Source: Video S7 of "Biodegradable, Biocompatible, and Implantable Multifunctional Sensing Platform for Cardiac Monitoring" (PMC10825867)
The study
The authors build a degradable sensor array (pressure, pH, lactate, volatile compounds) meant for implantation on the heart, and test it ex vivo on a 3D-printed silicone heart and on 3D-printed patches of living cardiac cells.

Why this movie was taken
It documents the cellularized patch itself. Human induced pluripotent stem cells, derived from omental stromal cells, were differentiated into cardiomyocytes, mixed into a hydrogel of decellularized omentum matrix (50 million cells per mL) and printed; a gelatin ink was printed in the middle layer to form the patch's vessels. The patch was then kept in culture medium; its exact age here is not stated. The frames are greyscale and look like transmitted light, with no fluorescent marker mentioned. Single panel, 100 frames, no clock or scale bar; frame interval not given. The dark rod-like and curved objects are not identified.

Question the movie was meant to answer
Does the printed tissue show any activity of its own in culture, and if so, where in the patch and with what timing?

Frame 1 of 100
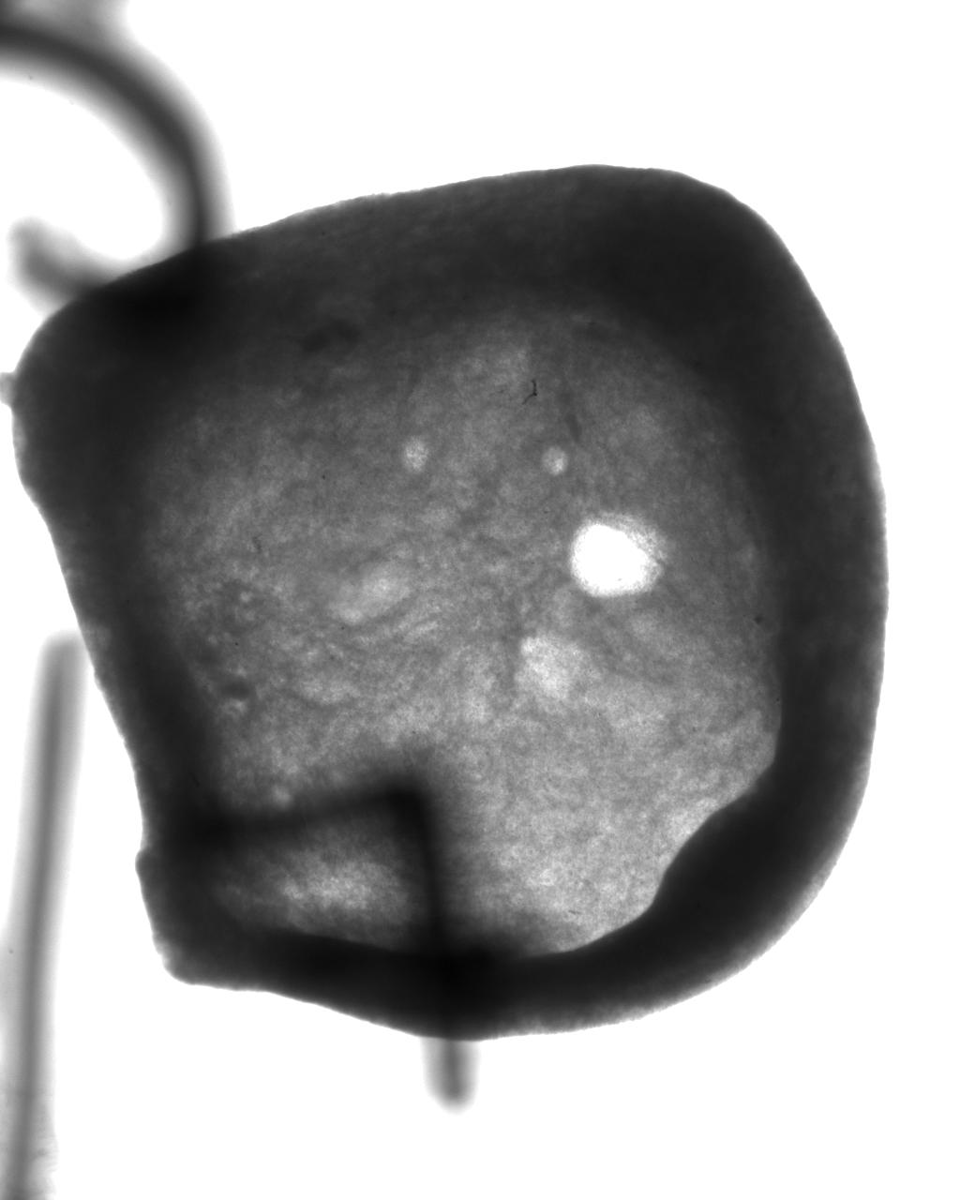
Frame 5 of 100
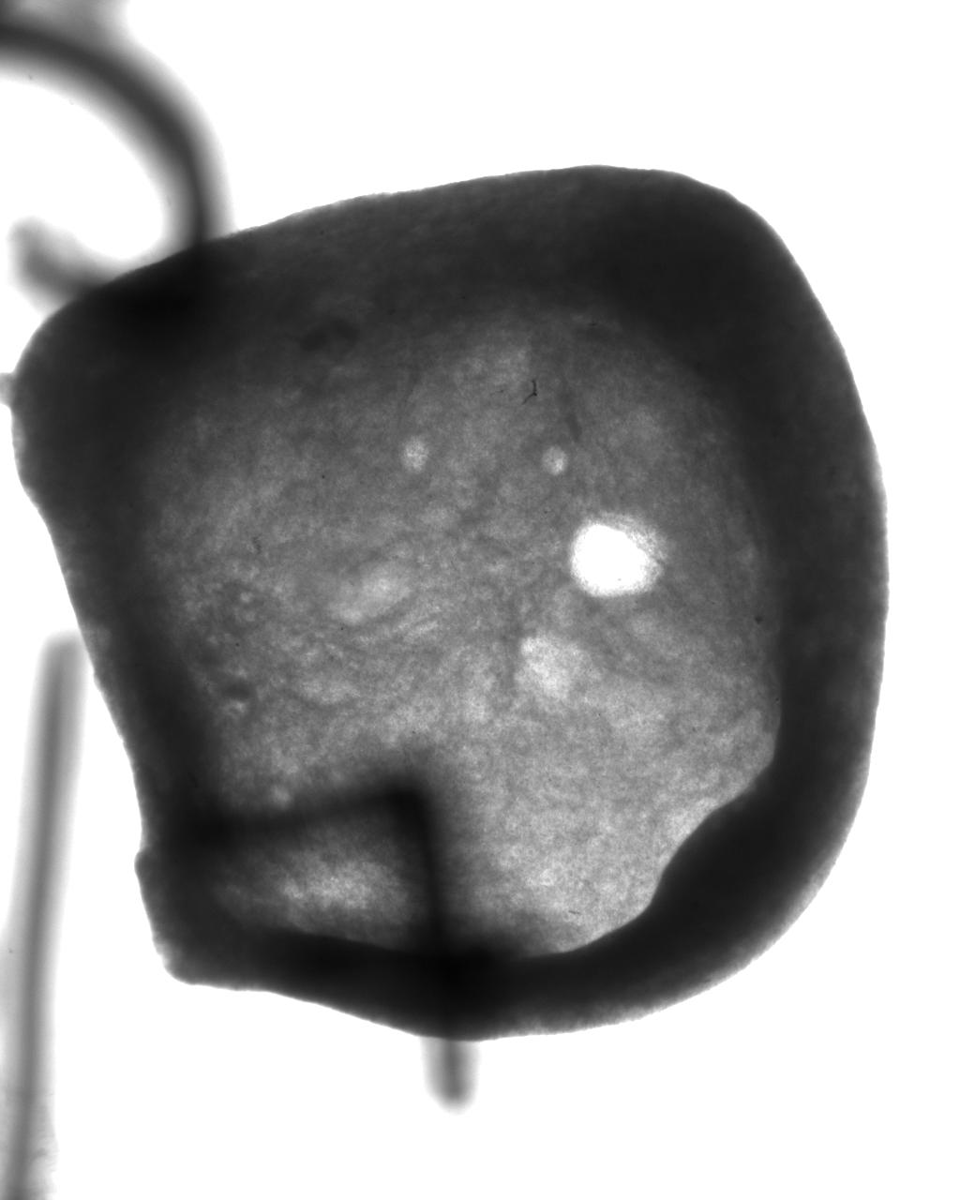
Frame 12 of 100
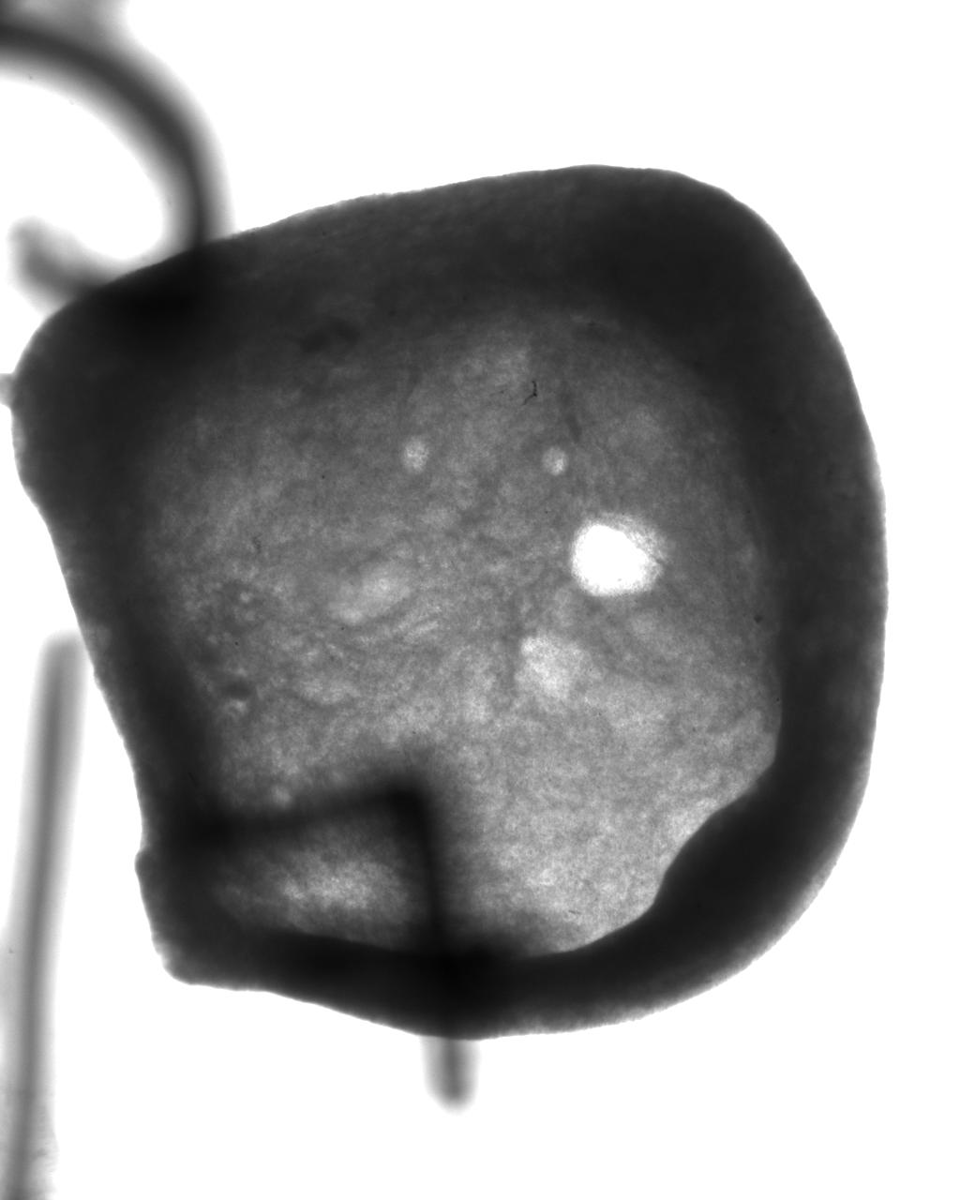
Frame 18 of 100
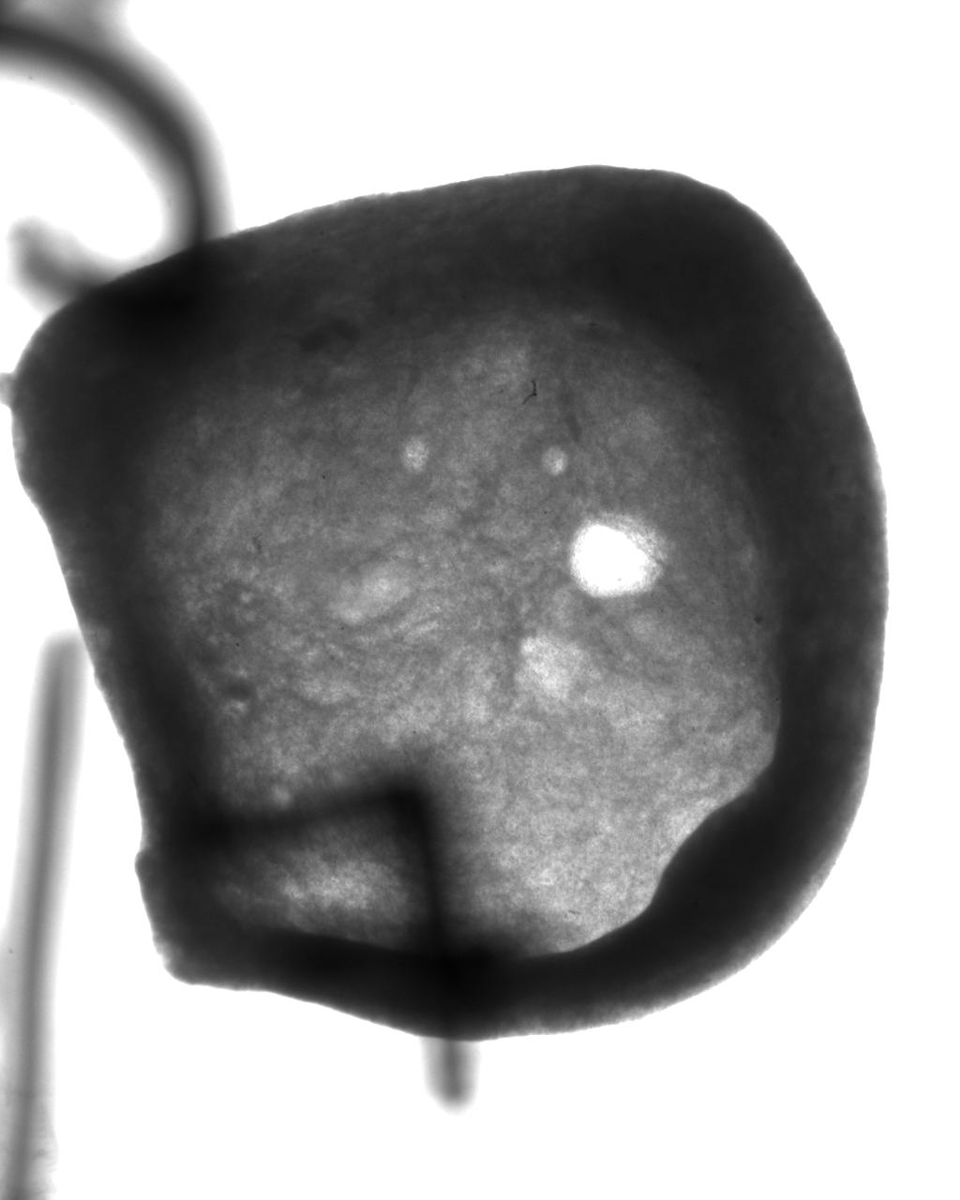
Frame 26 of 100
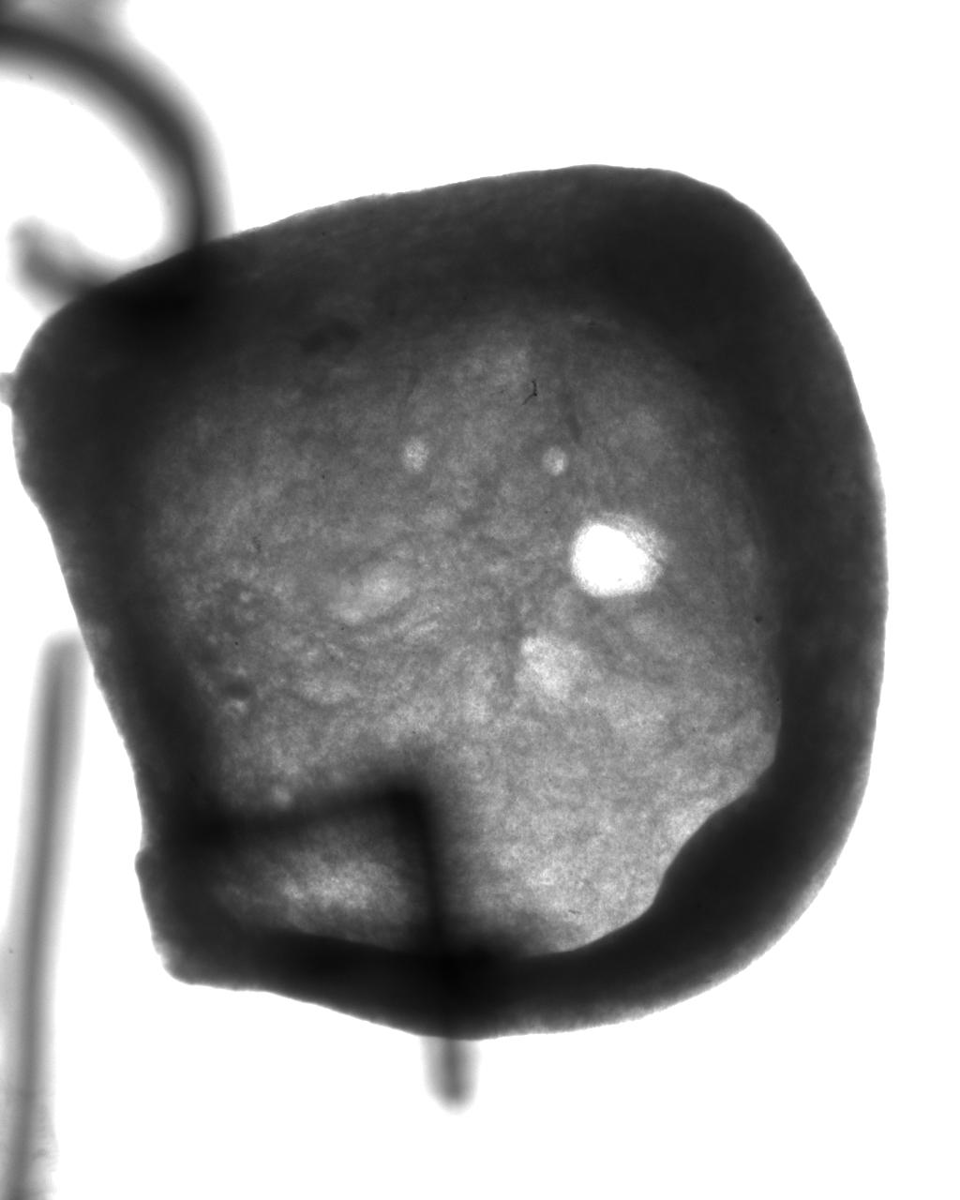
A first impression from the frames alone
The rim moves in a fixed sequence, but the measured delays span only part of a cycle, so a circulating wave is unproven. The rim moves almost continuously, with similar times in and out, and the corner's outward extreme leads the bulge's by 4 to 5 frames in cycle after cycle. That invites a re-entrant wave in a ring of muscle. However, one wave circling a ring must accumulate a full cycle of delay (about 13.5 frames) around the circumference, and the local shrinkage delays in the summary cover only about 5 frames. A focus whose excitation spreads around both sides, or a bending ring that carries its parts passively, would account for that partial span. A sector with delays of 5 to 13 frames would be needed to close the loop. The fixed order is measured; the mechanism is inference. If the loop does close, this would be a printed patch with an arrhythmia built into its geometry, which matters for a graft.

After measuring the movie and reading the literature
Printed heart patch contracts in a fixed sequence
In this one movie a 3D-printed patch of human heart cells does not squeeze all at once: parts of its thick rim contract in the same order in all seven beats measured, but the movie cannot tell whether a signal circles the rim, spreads from one spot, or several regions simply beat out of step.

The patch is a disc of printed human heart tissue about 16 mm across, with a thick dark rim and a thin centre. The paper says that it beats and plots one amplitude trace. The question is whether the beat has an order in space, and whether that order means a wave circling the rim.

The limits come first. This is one patch in one movie, with motion only: no voltage, calcium, cut or pacing test. The test that the reader proposed, phase winding around the rim, could be run but failed its controls: it gives 0 to 4 turns according to depth and measure, and 1 turn for a still or standing image.

The order itself is real. The lower-left corner reaches its outward extreme before the bulge in 7 of 7 cycles, by 4.66 +/- 0.27 frames of a 13.5-frame period. Times in and out are similar and the ring never falls still. A still image with noise gives 0.006% strain against roughly 0.4% measured. One synchronous squeeze, passively bent, fits poorly.

Local shortening has a direction in places. In the right and top sectors its peak moves counterclockwise in 7 of 7 cycles under all 4 measurement settings; in the bottom sector under only 2 of 4; two short stretches go clockwise in one setting each. The overall direction index for this strain is 0.81 to 0.95, but only 0.33 to 0.85 for other measures. The index separates travelling from standing images. It does not separate a wave from neighbouring regions that beat out of step: simulated with no wave, these reach 0.95 in 90 of 480 runs.

The reader's partial span holds best for areal shrinkage 100 px inside the edge, where 79% of the amplitude lies within 6 frames. It does not hold for circumferential shortening, whose lags cover most of the cycle.

Cause is therefore untested. A focus at the upper right explains R2 0.44-0.49 of the motion, one circulating wave 0.41-0.42, three 0.44-0.48. Conduction above 10 cm/s in a similar patch would let a focus cover half the rim in the observed time. I give mainly one-way spread 40%, out-of-step regions 30%, re-entry 25%.

The source paper reports beating without spatial timing. Spontaneous circulating waves in human iPSC rings are already published. What is left as new is a reproducible contraction order around an unplanned rim in a printed patch. Voltage mapping or one cut through the rim would decide.

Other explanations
1. Re-entry around the rim, about 25%. For: right and top sectors counterclockwise in 7 of 7 cycles; 40 of 47 simulated one-wave re-entries reach an absolute index of 0.95; continuous motion; a 47-53 mm lap in an inferred 0.71 s needs about 7 cm/s, plausible. Against: simulated re-entry wound once in 47 of 47 runs, the data do not do so consistently; the bottom sector is about 2.5 frames out of step with the right for one lap and has no reliable direction; one-wave fits (R2 0.41-0.42) are below a focus (0.44-0.49); the best re-entry fit needs three waves (0.44-0.48).
2. Separate regions beating at one rate but out of step, little or no wave, about 30%. For: 90 of 480 such simulations reach an index of 0.95; three separate strong sectors. Against: phases stay locked for 7 cycles, which in continuous tissue suggests coupling (inference). Not fitted to the data.
3. One synchronous contraction bending the ring passively, about 3%: R2 0.28-0.34. Viscous lag was not modelled.
4. Artefact, about 2%: rods clear of the tissue move 0.02-0.13 px (the 0.62 px at the lower rod tip is not explained); static control 0.006% strain.
Pacing: none is mentioned in the patch methods; the movie alone cannot exclude it. With phase left free the rim model explains 52-57% of the motion, so small R2 differences do not decide.

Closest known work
Nearest, PMC7070090 (passages opened): hiPSC-cardiomyocyte tissue rings in which re-entrant waves (groups of one, two or three) arise spontaneously and persist at about 2-4 Hz, by calcium imaging; also rings with zero circulating waves. Same: unpaced human iPSC cardiac ring. Differs: purpose-made rings with pillars of 1-5 mm and imaged excitation; here an unplanned rim of about 50 mm around a thin sheet, an inferred 1.4 Hz, motion only. Left as new: only that a printed, rectangular-design patch shows a reproducible contraction order around a rim; circulation is not shown.
PMC7031392 (passages opened): modelling of such waves, more waves in larger rings.
PMC5715012 (passages opened): spiral re-entry in drug-treated hiPSC sheets seen by motion imaging, backed by voltage dye; unidirectional contraction waves before drug. Same readout; no rim.
PMC6548966 (passages opened): omentum-gel printed patches, calcium propagation above 10 cm/s; no circulation in the passages read.
PMC10850789 (abstract in search only): closed-loop hiPSC tissue with spontaneous travelling waves.

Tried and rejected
Winding number as decider: varies 0-4 and returns 1 in controls. Direction index as proof of a wave: out-of-step regions reproduce it in 90 of 480 runs, so my earlier statement that directional spread is established is withdrawn. Speeds from within-sector lags: top delay varies 2.2-12.5 frames with window, not quoted. Optical-density phase: in the left rim opposite in phase to outward motion, so confounded. Displacement phase alone: rigid motion can wind, so strain was used. First outline followed the inner hole on the right and was redone (then 14). Harmonic phase to separate active from passive sectors: strong sectors mostly agree, others scatter. Inverse elastic fit: index 0.68-0.86, winding 1-4 with regularisation. Alternans: half-frequency about 10% of fundamental, not pursued.

